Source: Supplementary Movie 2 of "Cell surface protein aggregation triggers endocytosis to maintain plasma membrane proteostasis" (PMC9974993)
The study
The authors examine how cells handle antibodies that bind surface receptors, starting with BS4, an engineered antibody with four binding sites that recognises two different sites on the receptor HER2. They use live and fixed imaging, inhibitors and mutant proteins. The main cell line is SkBr3, a human breast cancer line; the caption of this movie does not name the line, but the related figure panels use SkBr3.

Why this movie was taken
It compares the plasma membrane of live cells without and with BS4. Cells express GFP-GPI, a membrane-anchored GFP that marks the plasma membrane (green). Left panel, labelled GFP-GPI: before antibody. Right panel, labelled GFP-GPI+BS4: imaging started immediately after adding BS4 labelled with DyLight-650 (magenta, 3 µg/ml in the methods). The two panels appear to show the same field, recorded one after the other. Z-stacks covering 3.6 µm were taken every 10 s for 30 min at 37 °C; how they were projected here is not stated. Clock in min:sec, 00:00 to 30:00. No scale bar is given.

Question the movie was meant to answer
How does the plasma membrane move without and with BS4, does this differ between the two, and where is the antibody seen over time?

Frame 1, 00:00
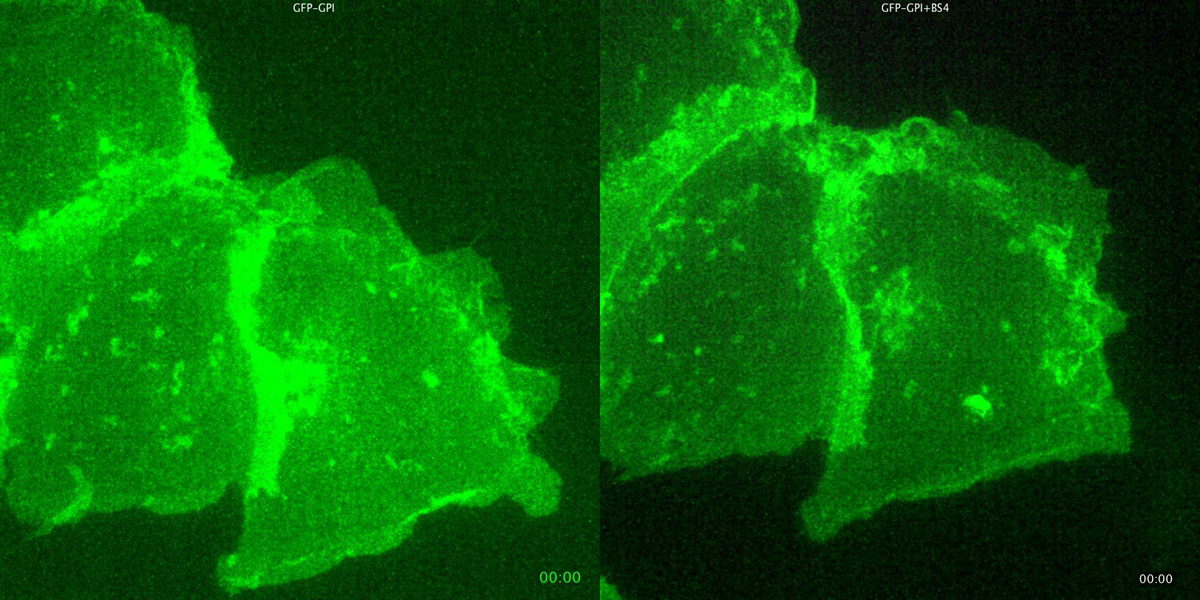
A small group of epithelial cancer cells, probably SkBr3, spreads on the substrate with its inner sides pressed against neighbours and a lamella-bearing margin facing open space, although any neighbour without GFP-GPI would be invisible here. GFP-GPI sits in the outer leaflet through a lipid anchor, so it reports where plasma membrane is and where it folds or stacks, but not the actin beneath that would drive such folding. In HER2-overexpressing cells, HER2 is known to stay at the surface, in actin-rich protrusions, and to be internalised poorly (PMC5378417). BS4, with four arms for two HER2 sites, could link many receptors into networks; the experiment asks whether this changes membrane movement and where the antibody then goes.

Before antibody, the cells already have an active-looking surface: thin, broad lamellae extend from the free edge, with brighter folds just behind them that are probably ruffles. GFP-GPI is strongest where neighbours meet, as expected where two membranes overlap or stand upright. Scattered bright patches over the cell bodies could be surface folds or endocytic compartments.

At the start of the BS4 recording, the same cells keep lamellae, convoluted marginal folds and contacts, and no BS4 signal is detectable yet. Their weaker GFP-GPI may reflect bleaching or display scaling, so shape and motion are safer comparisons than brightness.

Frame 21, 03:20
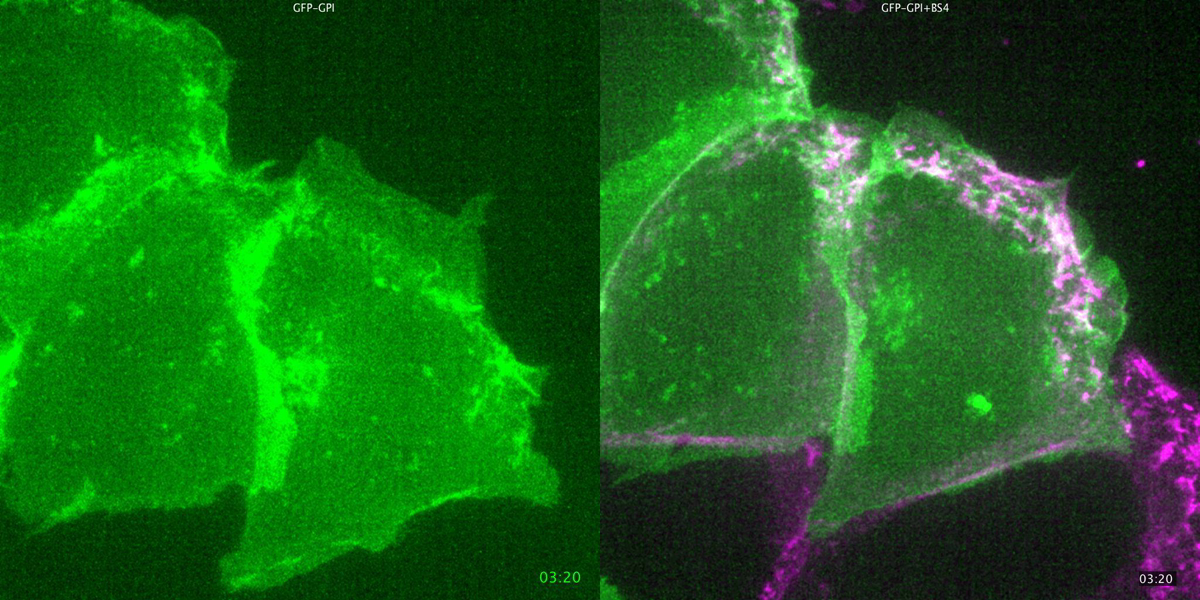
The BS4-bound cell folds a broad lamella back onto itself and sweeps the antibody inward with it. BS4 is faintly visible by about 01:10. The lamella's margin then lifts into a bright rim, and by 03:20 the sheet has retreated several micrometres into a pointed corner. Fine BS4 lines move inward with it, and a BS4 streak comes to mark its retracted edge. Diffuse antibody thus becomes ridges and clumps along the folded belt and the upper end of the contact. Retrograde actin flow beneath the folding sheet is the probable driver, with the four arms perhaps holding receptors together. HER2 is also denser in actin-rich ruffles of SkBr3 cells (PMC7344305), which would favour the same places. Membrane stacking alone is a poor explanation, because much of the contact carries GFP-GPI but little BS4. The central GFP-GPI patches stay unlabelled, so they are probably internal compartments or HER2-poor membrane.

A rounded lamella grows beside the collapsing one, and lamellae extend and fold before antibody too, so binding does not block motility. In these first three minutes the upper edge of the right-hand cell moves about 1.1 µm per minute in both recordings. BS4 also reveals neighbours that lack visible GFP-GPI.

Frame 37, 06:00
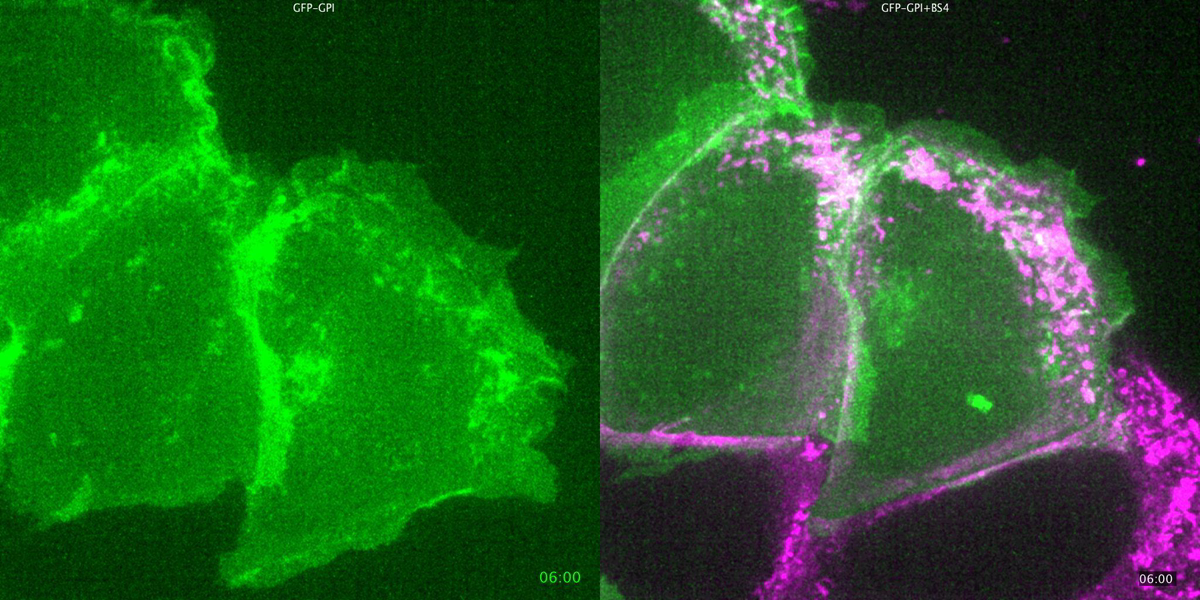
BS4 is being carried toward the cell body and gathered into compact clusters. Behind the free edge of the right-hand cell the BS4 pattern flows inward at a median of about 0.4 µm per minute, with some lines faster, while the short ridges thicken and break up into rounder clumps by about 05:10. By 06:00 the belt is denser and its inner border lies closer to the cell body. The GFP-GPI-negative neighbour changes the same way, so the reporter is not the cause. Along the concave, quiet edges BS4 stays mostly smooth, so binding alone does not produce clumps; local folding, dense HER2 or both probably matter.

This inward movement fits crosslinked receptors riding with the actin beneath folding ruffles, although actin is not labelled. Ruffles could also be closing and trapping membrane and fluid, but no hollow vesicle is resolved, so uptake remains unproven.

Lamellae keep cycling in both recordings. Before antibody, one folds into a spike at 04:10 and collapses, then low lamellae return. With BS4, the right-hand lamella shrinks by 04:10 and regrows by 06:00, still nearly free of BS4, perhaps because its HER2 has been swept behind it faster than new receptor and antibody arrive.

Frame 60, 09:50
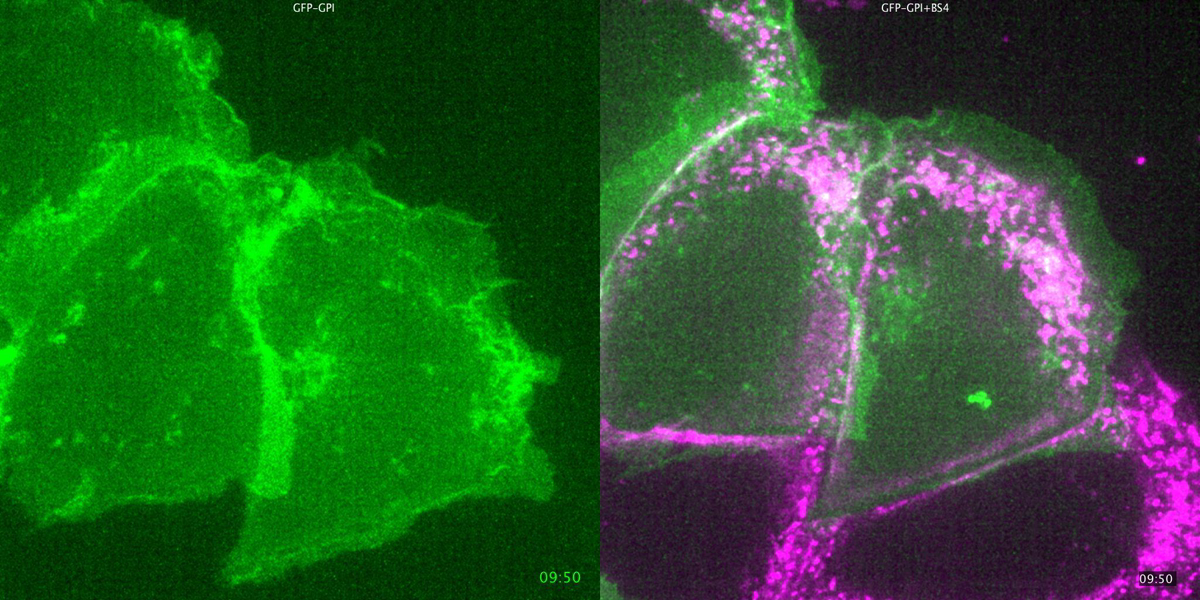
The cells are separating two kinds of surface: a thin advancing rim with little BS4 and a belt of clustered BS4 behind it. In the right-hand cell, the scalloped, pointed lamellae of 06:00 to 08:00 widen and merge, forming an almost continuous smooth rim by 09:50. The belt's inward flow meanwhile slows to a median of about 0.15 µm per minute, as if the clusters were reaching the place where flow ends, and they become rounder and denser at the belt's inner side. Actin probably still pushes the rim outward while crosslinked HER2 stays at its base; free HER2 would be expected to diffuse back into the rim. BS4 labelling nears its maximum by about 10 minutes, so most accessible receptors may now be occupied.

Before antibody, the same edge keeps throwing up folds and spikes, especially at 08:00 to 09:10, but it also makes smooth lobes. One smooth phase with BS4 is therefore within the normal cycle.

Puncta also become clearer along the left-hand cell's curved edge and the contact, and the first ones lie near the right-hand cell's central GFP-GPI patch, so BS4 is no longer limited to the most ruffled margin. A few clumps look ring-like around 07:20, hinting at closed ruffles or vesicles, but connection to the surface cannot be excluded.

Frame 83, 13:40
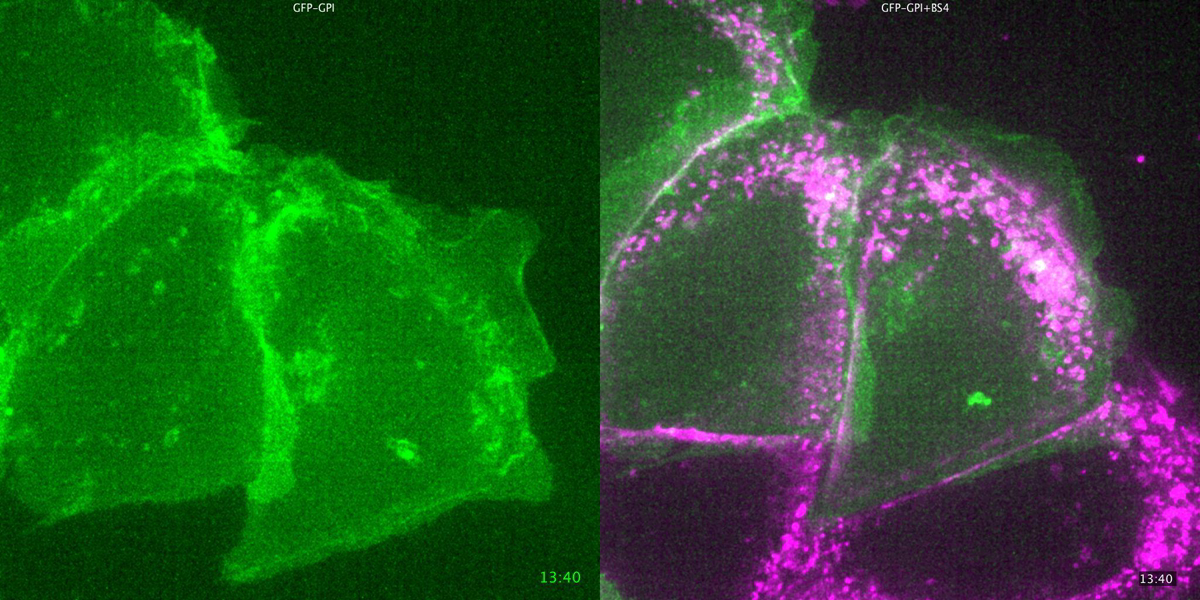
The BS4-bound cells keep their rims moving while clustered BS4 stays behind them, now almost stationary. The right-hand cell's rim throws up a spike at 10:30 to 11:10, which collapses by 12:20; the rim stays wide, with a lifted fold along its outer side, and only begins to shrink by 13:40. Before antibody, the same edge gathers into folds, then a lamella broadens from 12:20 to 13:40. Both recordings fit the same protrusion-and-folding cycle.

BS4 clusters become rounder and better separated, especially at the belt's inner side and in the GFP-GPI-negative neighbour. Crosslinked HER2 is probably coalescing, or entering vesicles, but live imaging of total BS4 cannot tell surface from interior.

Before antibody, the right-hand cell lights up a GFP-GPI compartment within one 10-second step at 12:10. It appears as a compact spot nearly 2 µm wide, well inside the cell and away from the ruffling edge, becomes ring-like within about 20 seconds, and persists. A ruffle closing into a macropinosome would hardly appear so suddenly there. GFP is quenched by acid, with a pKa near 6 for EGFP (PMC6032295), so an acidic endosome may have lost its acidity; a compartment moving into the imaged depth is the alternative. A BS4-free GFP-GPI body occupies a similar place in the later recording; if it is the same structure, it existed before BS4 arrived.

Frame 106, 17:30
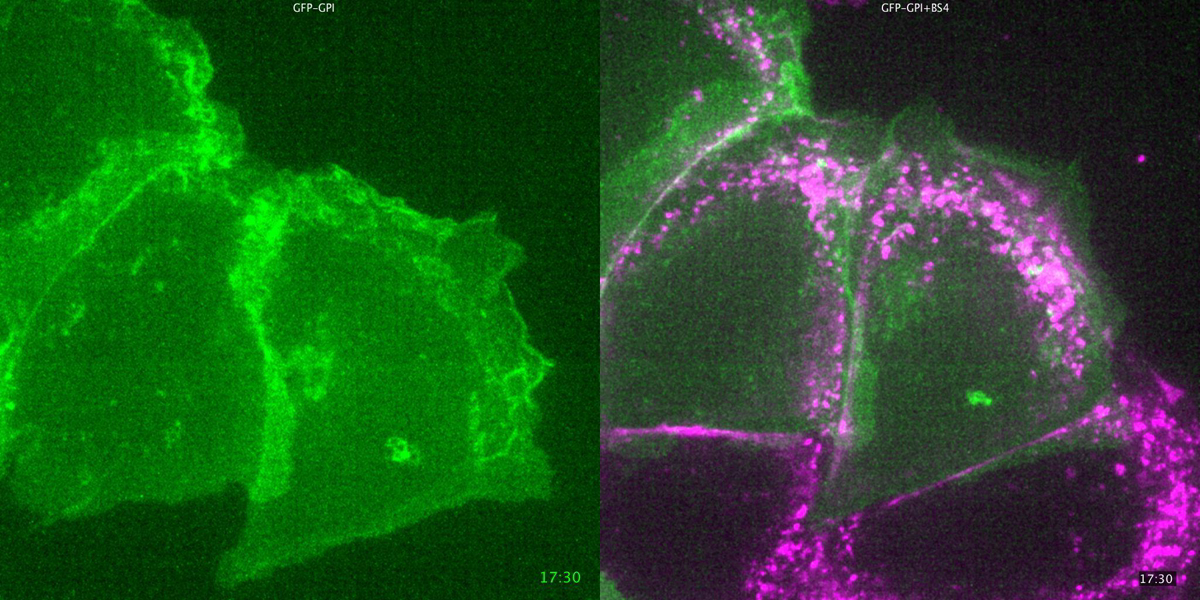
The cells complete another protrusion-and-folding cycle in both recordings. Before antibody, the right-hand cell's broad lamella folds into ridges by 14:20; a new lamella pushes out beyond them by 15:40, lifts at its edge, and collapses into a folded ridge by 17:30. With BS4, the wide smooth rim also folds: its margin lifts into a bright line, and by about 16:00 it has drawn back to a narrow, pointed sheet, losing nearly 70 µm² of spread area. A rounded lobe then forms near the contact as spreading resumes. BS4-bound cells therefore still fold and retract their lamellae.

BS4 in the left-hand cell beside the contact changes from haze to discrete puncta, and in the right-hand cell several puncta persist inward of the belt, near the central GFP-GPI patch. Early endosomes moving inward are plausible, though dorsal surface transport would look similar. A new BS4 streak ahead of the belt shows that rim folds can still carry antibody.

Before antibody, the ring-like GFP-GPI structure resolves into small adjoining rings, favouring a vesicle cluster; its probable counterpart in the later recording carries no more BS4 than its surroundings, as expected if it is sealed inside.

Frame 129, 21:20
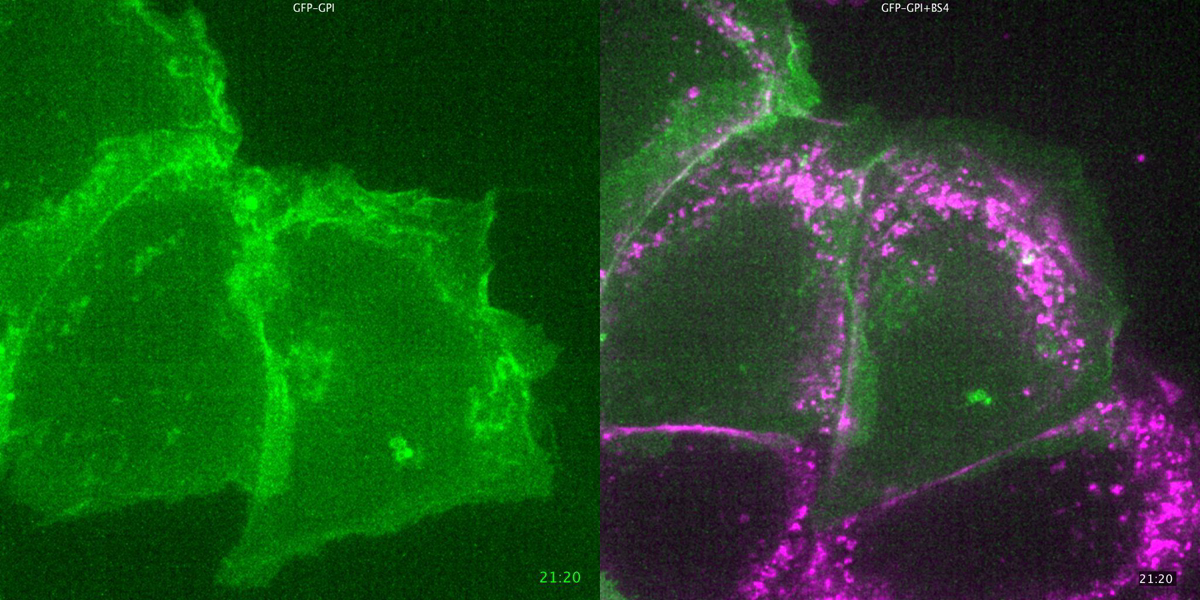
The two recordings run the same cycle at different tempos in this interval. Before antibody, the right-hand cell runs through another whole cycle: pointed lamellae rise from the folded edge by 18:50, a rounded lamella replaces them by 20:00, its margin lifts into a bright arch by 20:40, and it collapses into ridges by 21:20. With BS4, the lobe beside the contact instead merges into a broad, fairly smooth rim that is still growing slowly at 21:20, with only small folds at its outer side. This rim is re-spreading after the retraction of 14:00 to 16:00, so its smoothness alone does not show that BS4 dampens folding. Slower turnover is possible, perhaps through altered actin attachment, but time, light exposure or normal variation could also explain it.

BS4 remains behind this rim, apart from streaks at its base, and the belt no longer moves measurably inward. It looks more punctate, and isolated puncta lie deeper in the GFP-GPI-negative neighbour, which fits endosomes moving inward without proving uptake. Before antibody, the ring-like GFP-GPI bodies look more compact and rounded but do not clearly shrink.

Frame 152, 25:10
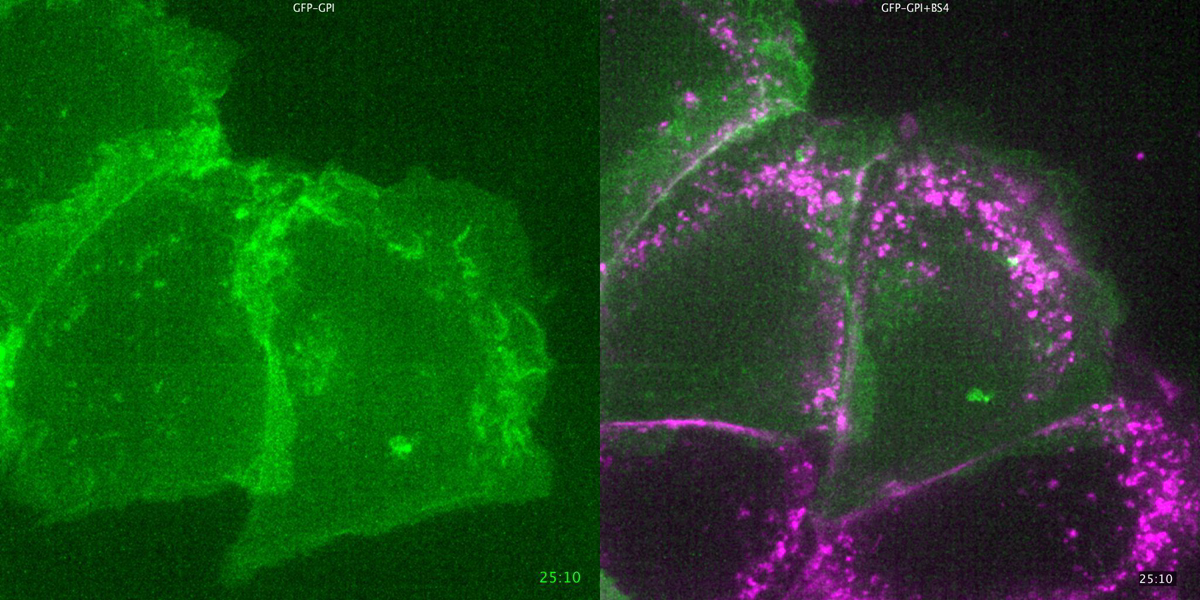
Without antibody, the right-hand cell rebuilds its leading edge as a protrusion wave that travels sideways. Its margin is still a tight ridge at 22:00; a thin rounded lamella pushes out beside the contact by 22:40, then protrusion shifts along the edge until one broad, smooth sheet covers it by 25:10. The old ridge stays behind and breaks into short folds, as expected if local actin assembly advances the rim while earlier ruffles flatten or are drawn back.

The BS4-bound cell changes more slowly: its rim stays broad until about 24:00, then breaks into shallow scallops and starts to draw back, leaving a small lobe on its outer side by 25:10. The smooth sheet before antibody shows that this shape needs no BS4, so any difference lies in tempo rather than shape.

BS4 stays mostly in rounded puncta behind the rim. One persistent belt spot carries both GFP-GPI and BS4, fitting either a shared vesicle or a surface fold.

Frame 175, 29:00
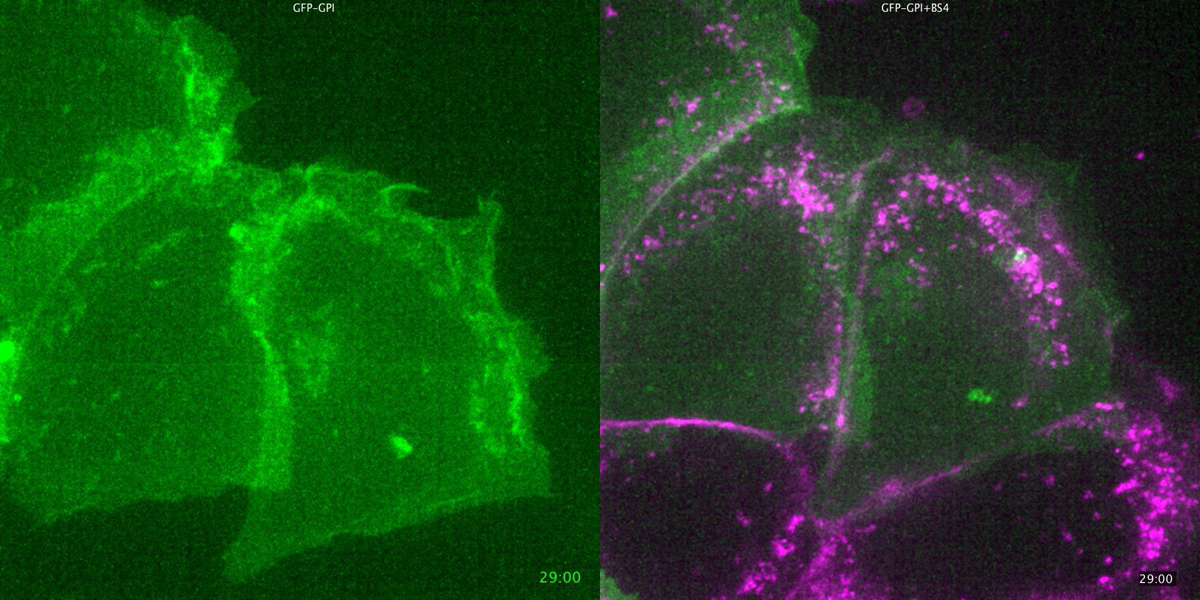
Both cells draw back their rims in this interval. Without antibody, the right-hand cell dismantles the broad sheet it had just built. Next to the contact its margin curls into an arch by 25:50; the outer rim then folds, draws into points by 27:00, and retracts to a concave edge with a tall spike by 28:20. A rounded lamella pushes out beside the contact at 27:40, but its margin lifts and curls by 29:00. Actin assembly and rearward pull are probably alternating locally, with weakly attached lamellae peeling up as ruffles.

The BS4-bound cell retracts more gently: its rounded rim becomes angular, with a corner and a concave flank by about 26:50 to 27:40, its outer lobe shrinks to a point, and the flank then begins to fill in. Retraction thus continues under BS4, though more slowly and with fewer raised folds; the recording order still confounds that difference.

BS4 stays in puncta behind the rim, better separated than in the first ten minutes even though the label as a whole has faded, which fits continued coalescence or endosomal sorting.

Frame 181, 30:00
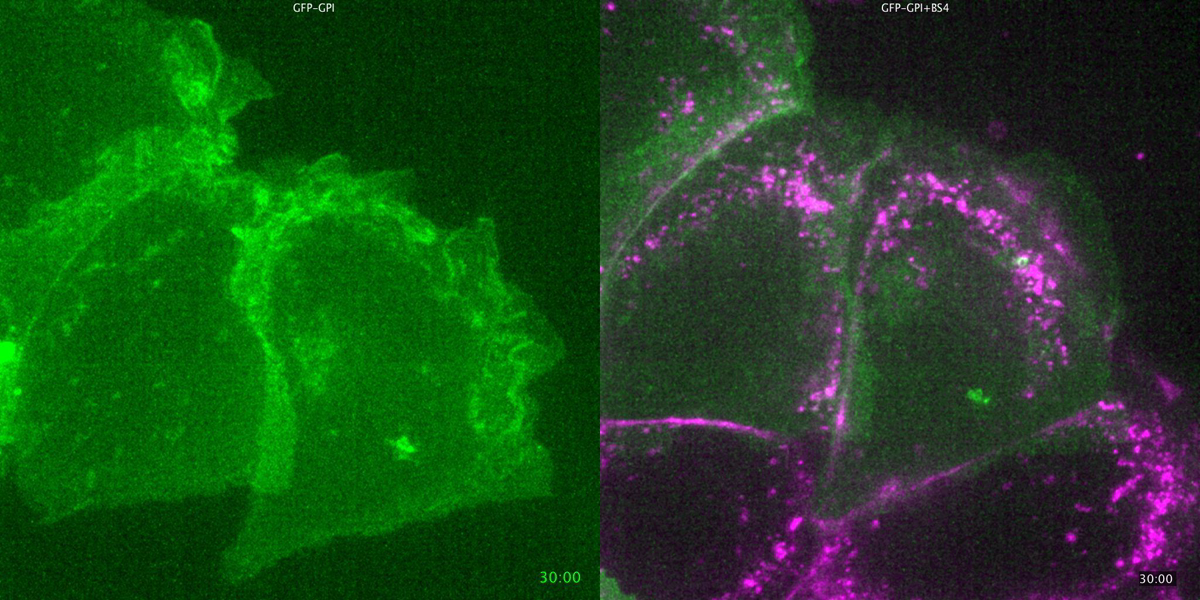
Without antibody, the right-hand cell is still rapidly remodelling its edge at the end. The arch beside the contact folds back by 29:20, and a pointed lamella replaces it by 29:40. The outer spike shortens into a blunt flap, while the flank below it pushes out a folded lobe by 30:00. The BS4-bound cell is also protruding again: the flank it had drawn back fills out into a rounded rim that absorbs most of its small outer point. BS4 therefore leaves both halves of the cycle, extension and retraction, in place; they run more slowly in this recording, but recording order and light exposure remain confounders.

BS4 does not enter the new rim in quantity. It stays in bright puncta behind it, with a diffuse streak at the rim's base and smooth label along quiet borders. Over 30 minutes, clustering and limited inward spread are clear, but internalisation is not. The compact GFP-GPI bodies remain free of BS4 above their surroundings, so they probably formed before antibody and have received little BS4-bound membrane since.

